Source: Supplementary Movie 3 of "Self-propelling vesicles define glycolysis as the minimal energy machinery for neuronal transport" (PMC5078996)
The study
The authors ask how the energy for fast axonal transport is supplied in neurons, and examine the enzymes of glycolysis using purified mouse brain vesicles, cultured rat neurons and in vitro assays.

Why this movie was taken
It is one of a set in which individual glycolytic enzymes are silenced by siRNA. Here the enzyme is phosphoglycerate mutase (PGM). Embryonic (E17) rat cortical neurons were electroporated with BDNF-mCherry, which labels BDNF-containing vesicles, and grown in microfluidic chambers. Axons were filmed live in the distal part of the microchannels, about 450 µm from the chamber holding the cell bodies, at 37 °C on a spinning-disk confocal microscope. Two panels side by side: Si-CTRL (control siRNA) on the left, Si-PGM on the right. Contrast is inverted, so mCherry signal appears dark on a light background. One image every 0.2 s for about 30 s (150 frames); the printed clock runs from 0 to 29 sec. Scale bar 5 µm.

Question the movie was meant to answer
Does the movement of BDNF-mCherry vesicles in axons differ between control and PGM-silenced neurons, and if so, how?

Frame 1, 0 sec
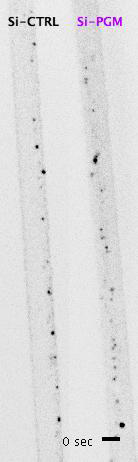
These are distal cortical axons, each confined in a microchannel about 450 µm from the cell bodies and carrying BDNF, a neurotrophin, in vesicles marked by BDNF-mCherry. In other work, such vesicles ride along microtubules, with kinesin-1 pulling them toward the terminal and dynein toward the soma, and huntingtin helping to link motors to cargo. Each motor step costs one ATP, and earlier work found the glycolytic enzyme GAPDH on fast-moving vesicles, suggesting that fuel may be made on board. PGM converts 3-phosphoglycerate to 2-phosphoglycerate, between glycolysis's two ATP-yielding steps, so losing it should starve pyruvate kinase of substrate and could also back up the reactions above. The test is whether transport suffers, or whether residual PGM or mitochondrial ATP is enough.

At time zero, both axons are stocked with BDNF vesicles, strung in single file along the axon's path through each channel. PGM silencing has therefore not prevented vesicles from reaching this distance, although some may have arrived before the enzyme was depleted. The Si-PGM axon holds somewhat more, often faint puncta, plus two large, intense ones that are probably clusters or bigger organelles. That crowding could reflect stalling or merely different expression; one still frame cannot show motion or its direction.

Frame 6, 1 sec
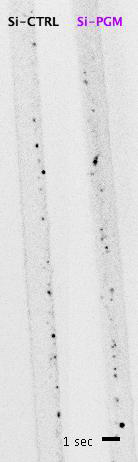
Motors are running in both axons, so PGM silencing has not shut down BDNF transport. Over this second, the lowest prominent control vesicle glides steadily for a little over 1 µm, a speed typical of microtubule-based fast transport, while another farther up the axon starts the opposite way, mostly in the second half. Two opposite-acting motor types, probably kinesin-1 and dynein, therefore appear active, although the soma's direction is not given.

In the Si-PGM axon, one small vesicle near the far end hesitates, then covers about 1 µm in the last half second, approaching a neighbour that first advances toward it and then slips back slightly. Such pauses and reversals are expected when opposing motors share a cargo. Another vesicle near the opposite end closes on a neighbour.

Most vesicles in both axons stay put, including the large Si-PGM ones, so stationary cargo alone does not indicate an energy shortage. One second is too short to compare speeds, and residual PGM or other ATP sources could be supporting movement.

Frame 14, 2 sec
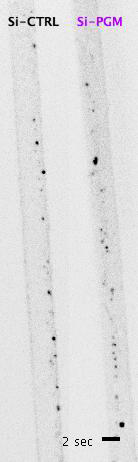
Fast transport runs in both directions in the PGM-silenced axon, so its motors clearly still have usable ATP. The quickest cargo is a faint mid-axon vesicle that slips past a larger, nearly stationary one, covering about 3.7 µm at over 2 µm/s. The two small vesicles that were hesitating near each other run together the same way for about 2.5 µm, keeping roughly the same spacing. Two neighbours advance likewise by just under 1 µm, one of them halting midway. At the other end of the axon, a vesicle travels about 3 µm in the opposite direction and catches up with its neighbour; their signals now coincide, though passing, clustering and fusion cannot be told apart. Opposite-acting motors, probably kinesin-1 and dynein, are therefore likely active here too.

In the control, the lowest vesicle continues for nearly 2 µm, while another steps briefly the other way and stops. The best Si-PGM runs thus match control so far. Residual PGM, stored ATP or mitochondria could be sustaining them, and the large, stationary Si-PGM bodies may be held by tethering rather than lack of fuel.

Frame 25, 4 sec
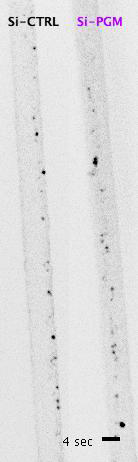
Motors keep moving BDNF vesicles both ways in the PGM-silenced axon, but its runs now tend to end beside other cargo. In the cluster at one end, two small vesicles each advance about 2 µm, one drawing level with a neighbour that stays put. Farther along, another creeps roughly 1.5 µm the opposite way and stops near a stationary pair. Vesicles probably gather where microtubules end, tracks are crowded or cargo is tethered. Failing ATP is a weaker explanation, because neighbours in the same stretch still move.

The overlapped Si-PGM signal near the opposite end resolves into two fainter puncta, the brighter advancing about 1 µm, which favours passing or brief contact over lasting fusion. The lowest control signal likewise separates into two, about 1.5 µm apart.

One bright control vesicle makes the cleanest run, steady at roughly 1.2 µm/s for 2.5 µm, probably with one motor type dominating. A few vesicles cannot establish a difference between axons, and the large Si-PGM bodies remain parked.

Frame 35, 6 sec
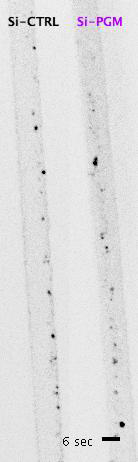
Motors carry vesicles in both axons, so PGM silencing still leaves usable ATP, though the longest run is now in the control. There a faint mid-axon vesicle keeps going for about 3.6 µm at nearly 2 µm/s, past a parked neighbour. The bright control vesicle and its fainter neighbour travel the same way, about 1.6 and 1.2 µm, creeping midway and quickening at the end. Probably each slows when its motors meet resistance or opposing pull. Farther down, a control vesicle leaves a stationary neighbour and runs just over 2 µm the same way, approaching the next.

In the Si-PGM axon, a vesicle near one end advances steadily for about 1.6 µm, and another in the lower cluster covers roughly 2 µm in the same direction. A lone vesicle beyond it moves nearly 1 µm the opposite way, and midway along the axon one joins its neighbour until their signals nearly coincide. Since a control run also ends close to other cargo, my earlier hint that this marks the Si-PGM axon looks weak. The large bodies remain parked, more consistent with tethering than a general ATP shortage.

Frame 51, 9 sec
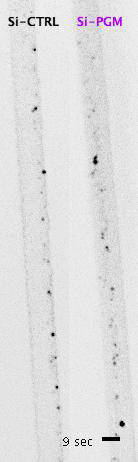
Motors in the control axon now drive the longest and fastest runs. The bright BDNF vesicle covers about 5.5 µm at nearly 2 µm/s with no evident pause, extending its earlier travel in the same direction, probably with one motor type in charge. Late in the interval a much fainter vesicle appears at the upper end and speeds the opposite way for roughly 8 µm at about 5 µm/s. The bright vesicle's fainter companion advances only about 1 µm and is overtaken near the end, so it probably lacks engaged motors or rides a different microtubule, and slow cargo need not block the path. Lower down, two close control puncta become a single signal, through overlap or one leaving focus.

PGM-silenced motors are still working, but I see only shorter or slower movements. A faint vesicle near the upper large body moves about 3 µm away from it and then slows, the lone vesicle before the lowest large body creeps about 1.2 µm toward it, mostly late, and a compact cluster loosens into two puncta roughly 2 µm apart. This is the first interval in which control runs clearly exceed those in Si-PGM. It could reflect a tighter ATP supply, but two standout vesicles cannot establish that, and many control vesicles are also parked.

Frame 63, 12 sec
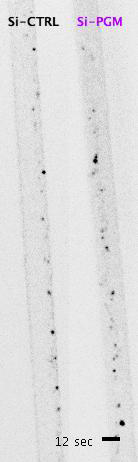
Control motors carry the fastest cargo so far, while those in the PGM-silenced axon keep working at a slower pace. The faint control vesicle that entered from the upper end covers about 14 µm in 2.4 s, near 6 µm/s, passing the bright vesicle and its companion without stopping. BDNF vesicles in other cortical axons average about 0.7 µm/s (PMC1180452), so this is unusually quick and could involve several cooperating motors. The bright control vesicle leaves its stationary companion and continues about 4 µm in its own, opposite direction, dimming late, probably by leaving focus. Their overlap was thus passing contact, not fusion.

In the Si-PGM axon, the lone vesicle above the lowest large body covers about 2.4 µm toward it, fastest in the first half and then slowing while still several µm away, so contact is unlikely to be the brake. In the cluster behind it, one vesicle hesitates, pulls clear of its neighbours and runs about 2 µm the same way. Near the axon's other end, a faint vesicle moves about 1.4 µm in that direction and stops. Usable ATP must therefore reach motors at several sites, through residual PGM, mitochondria or another source. Both large bodies stay parked. Control's lead in speed persists, but rests on few vesicles.

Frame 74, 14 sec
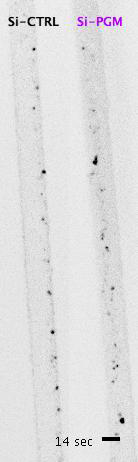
Motors in the PGM-silenced axon run both ways along one short stretch, so ATP is still locally sufficient. In the lower cluster, one vesicle advances nearly 3 µm and overtakes a neighbour that moves late, probably on an adjacent microtubule. Just beyond, a single intense signal resolves into two weaker puncta. One runs about 3 µm onward, slowing as it goes, while the other drifts back less than 1 µm. They were probably two overlapping vesicles, although fission cannot be excluded. Above the cluster, a faint vesicle makes the longest Si-PGM run, nearly 4 µm the opposite way at close to 2 µm/s.

The lone vesicle continues about 2.5 µm toward the lowest large body and almost reaches it. That body itself shifts about 0.7 µm toward the vesicle, mostly late, so I should soften my earlier view of it as firmly tethered; weak or intermittently winning motors could explain its long rest.

Control motors still move the fastest cargo. The faint vesicle holds about 6 µm/s for another 14 µm and reaches the bright vesicle parked midway, while a different faint one runs about 4 µm the other way at roughly 2 µm/s. Si-PGM thus matches control's slower runs, but not its fastest.

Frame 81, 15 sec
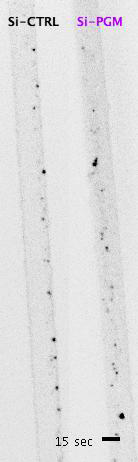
Motors now move even the large lowest body in the PGM-silenced axon, so local ATP suffices to haul bulky cargo. After a slow start it travels about 1.2 µm toward the oncoming lone vesicle, then slows. My early reading of this body as tethered no longer holds; it was parked, and is probably now pulled by newly engaged or winning motors. The lone vesicle's signal disappears into the body and does not re-emerge, so it may be hidden, attached or fused.

In the nearby cluster, the brightest vesicle runs steadily for nearly 2 µm the opposite way to the body and passes a neighbour. Behind it, two fainter puncta converge, overlap briefly and separate, most simply by passing on adjacent microtubules, though both reversing is possible. Another small vesicle advances about 1 µm and stops.

In the control, one bright vesicle covers about 2 µm, mostly in a mid-interval burst, then halts, at a speed Si-PGM cargo also reaches. The faint fast vesicle is in another class: it passes the parked bright one and goes on for roughly 9 µm in 1.4 s, so control still has the quickest transport.

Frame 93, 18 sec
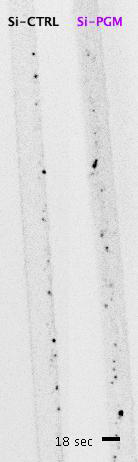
Motors in the PGM-silenced axon now work against one another, giving mostly short, reversible excursions. The large lowest body makes one more step of roughly 0.8 µm in its earlier direction, then parks again. Faint signal appears on the body's trailing side, so the lone vesicle that vanished into it may have passed by rather than fused, though another vesicle could have arrived. In the adjacent cluster, the brightest vesicle advances about 1.2 µm and stops, while the one ahead drifts back toward it. A third moves away from its neighbour, returns almost to contact, then retreats again, probably a tug-of-war between opposing motors on one cargo. Reversals like these require usable ATP but need not signal a shortage. The longest Si-PGM run is steadier: a faint vesicle goes about 3 µm toward the upper large body.

Control vesicles also move both ways: one near the far end waits, then bursts about 2.5 µm and slows, while a faint one runs steadily for about 3 µm the opposite way, toward a parked neighbour. These match the best Si-PGM run. The fast faint vesicle does not: it covers about 12 µm at around 5 µm/s, farther down the control axon.

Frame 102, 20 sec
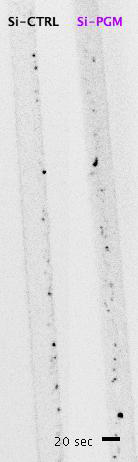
Motors in the PGM-silenced axon still step in both directions, but over this interval their work gives mostly small excursions. The large lowest body now reverses, creeping about 0.6 µm back along its path. Bidirectional movement favours opposing motors on one bulky cargo over simple tethering. The faint signal behind it becomes hidden again, so the fate of the vesicle that vanished there is still open.

In the adjacent cluster, one vesicle moves nearly 1 µm and slips partly back, while two others close on each other and stay almost touching, probably held in a similar motor balance. Midway along the axon, one vesicle signal shifts 1–2 µm and resolves into two faint puncta, more likely separating overlapped vesicles than fission.

Control motors still give the longest run, as the faint fast vesicle covers about 9 µm at close to 5 µm/s. A brighter one moves steadily at about 1.3 µm/s for just over 2 µm the other way, approaching its neighbour, and lower down another covers about 1 µm and stalls, so control cargo also halts without PGM loss. The two axons therefore differ in their fastest runs, not in whether their motors work at all.

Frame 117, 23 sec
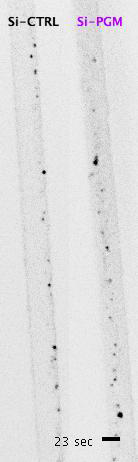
Opposite-acting motors carry several vesicles past one another at the upper end of the control axon. One covers about 6 µm and slips by the bright vesicle ahead. That vesicle, parked until then, sets off the opposite way for more than 4 µm in under a second, about 5 µm/s, while another enters behind it and runs about 7 µm in the same direction at over 4 µm/s. Lower down, the faint fast vesicle goes another 16 µm at nearly 6 µm/s before it can no longer be followed. At least three control cargoes have now moved this fast, all the same way, so one motor type is probably responsible. They probably use neighbouring microtubules, since none has to queue.

PGM-silenced motors also sustain a longer run, with a mid-axon vesicle leaving its neighbours for about 4 µm at roughly 1.5 µm/s, and another going about 2 µm the opposite way. Usable ATP is therefore present, though these runs are several times slower than the control's best. A few vesicles cannot settle a difference.

A small vesicle now separates from the lowest large Si-PGM body toward the cluster. If it is the one that vanished there, contact without fusion is likelier, but it could be another passing through.

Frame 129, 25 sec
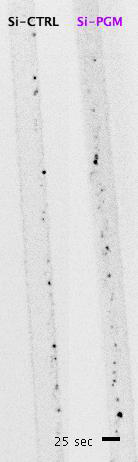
Control motors sustain another very fast run, now on a bright BDNF vesicle near the upper end. It travels about 10 µm in roughly 2.4 s, accelerating late and smearing as it goes. It passes another bright vesicle, which has advanced about 1.5 µm the same way and stopped, and meets a faint one creeping toward it. At about 4 µm/s on average, this is quick for kinesin-1, so dynein or several cooperating motors may be responsible. Kinesin-3 carries some dense-core vesicles, but silencing its member KIF1A left BDNF transport unchanged in mouse cortical axons (PMC10365837), which makes it a weaker candidate. The leading vesicle at that end moves about 3 µm the opposite way, while most control cargo lower down hardly moves.

PGM-silenced motors still work both ways, but over shorter distances. In the lower cluster and just above it, two vesicles each move about 2 µm toward the large body, while the small vesicle that separated from that body moves about 1.7 µm farther away. The body itself stays nearly still. Control has had the fastest cargo in every interval since about 9 s, which could reflect tighter ATP supply without PGM, but a few vesicles in one stretch are weak evidence.

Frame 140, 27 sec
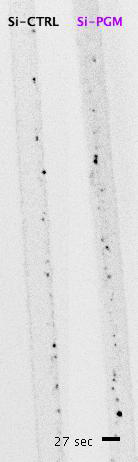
A motor team in the control axon keeps hauling the same bright BDNF vesicle, which covers another 12 µm or so in about 2 s without pausing. At roughly 5–6 µm/s it outpaces its earlier run and most reported kinesin-1 or dynein transport, so several motors may be cooperating under low load. It clears the faint vesicle it had met, which continues about 2 µm the opposite way and nearly touches the parked bright one, again suggesting parallel tracks. Lower down, a control vesicle advances steadily at about 1 µm/s, while most others rest.

PGM-silenced motors still have usable ATP and now sustain one of their smoothest runs. A faint mid-axon vesicle, clear of the stationary one beside it, travels about 4 µm at nearly 2 µm/s without a visible pause. Elsewhere the moves are shorter: one vesicle in the lower cluster moves about 2–3 µm toward the large body, a neighbour moves about 1 µm the same way, and a faint vesicle beyond the body moves about 1 µm away from it. The body and the small vesicle that left it hardly move. Processive transport therefore survives PGM loss, at about a third of the fastest control speed. Because control has shown more than one such fast cargo, the gap no longer rests on a single exception, but it is still a small sample.

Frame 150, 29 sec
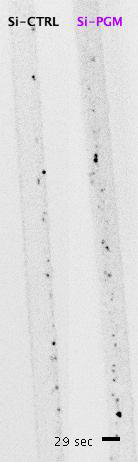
A motor team in the control axon is still hauling the same fast BDNF vesicle, which covers another 12 µm or so at a near-constant rate of about 6 µm/s. Such steadiness suggests one motor type is dominating without opposing pull. It passes the bright parked vesicle without slowing, about 1.5 µm to its side. That is wide for tracks within one thin axon, so the channel may hold neighbouring axons.

PGM-silenced motors still move cargo both ways, over short distances. In the lower cluster, one vesicle advances about 2 µm toward the large body, mostly late, while two overlapping ones separate as they move away from it, by about 1 and 2.5 µm. Mid-axon, the faint vesicle travels almost 2 µm farther and stops beside its neighbour.

Over the whole clip, PGM loss leaves bidirectional transport running, but I saw no Si-PGM vesicle sustain more than about 3 µm/s, whereas three control vesicles reached about 5 µm/s or more. That fits slower transport when glycolysis is cut at PGM, but these are few cargoes in one channel per condition, so kymographs from many axons are needed.

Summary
BDNF vesicles in these distal axons are probably carried along microtubules by opposite-acting, ATP-consuming motors. PGM lies between glycolysis's two ATP-yielding steps, so the movie tests whether its loss limits their fuel. Traffic ran both ways in both panels throughout. From 1 to 6 s, moving vesicles had similar speeds, up to about 2 µm/s, and many others stayed parked. A bright control vesicle then ran about 5.5 µm at nearly 2 µm/s by 9 s, and travelled over 30 µm one way in the whole clip. From about 8 to 23 s, a faint control vesicle crossed most of the field, over 80 µm, at 5–6 µm/s. Si-PGM runs were mostly 2–4 µm at up to 2–3 µm/s, and many reversed. From about 14 s, the large lowest Si-PGM body advanced, later reversed slightly, and ended roughly 3 µm from its start; the other large body crept about 1 µm out and back. Around 22 s, a parked control vesicle burst to about 5 µm/s, and from then to 29 s another travelled over 30 µm, reaching about 6 µm/s. A Si-PGM vesicle also ran smoothly for about 6 µm from 25 to 28 s, at about 2 µm/s.

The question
The movie answers partly. PGM silencing did not stop transport: vesicles moved both ways to the end, so motors retained usable ATP. It does suggest slower transport. Three control vesicles reached 5 µm/s or more, whereas no Si-PGM vesicle clearly sustained more than about 3 µm/s. Two other control panels from the same set of movies also contain runs of 5–6 µm/s, so such speeds are not a peculiarity of this control. Moderate runs overlap between the panels, however, and many control vesicles were also parked. One channel per condition cannot separate impairment from variation, and soma direction and residual PGM are unknown. Kymographs from many axons, with knockdown measured, would be needed to settle it.

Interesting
First, control vesicles held 5–6 µm/s, one from about 8 to 23 s and another from about 25 to 29 s, both in the same direction. This is far above the average of about 0.7 µm/s reported for BDNF in cortical axons (PMC1180452). It could reflect dynein or several cooperating motors; kinesin-3 is less likely, since silencing KIF1A left BDNF transport unchanged in mouse cortical axons (PMC10365837). I am confident they were fast, but not of the motor. Known channel polarity and motor-specific knockdown would test this.

Second, the large lowest Si-PGM body rested, advanced from about 14 s, then crept back by 20 s. It may be a multivesicular organelle or vesicle cluster pulled by opposing motors. The movement is clear; its identity and cause are guesses. LysoTracker or Rab7 labelling, then correlative electron microscopy, would identify it; motor inhibition would test the pull.

Third, a bright control vesicle stayed parked for 29 s while fast ones went by, the last about 1.5 µm to its side. It could be tethered, and the channel may hold several axons. Parking is certain, its cause is not. Membrane labelling would resolve the axons, and syntaphilin or actin perturbation could probe anchoring.

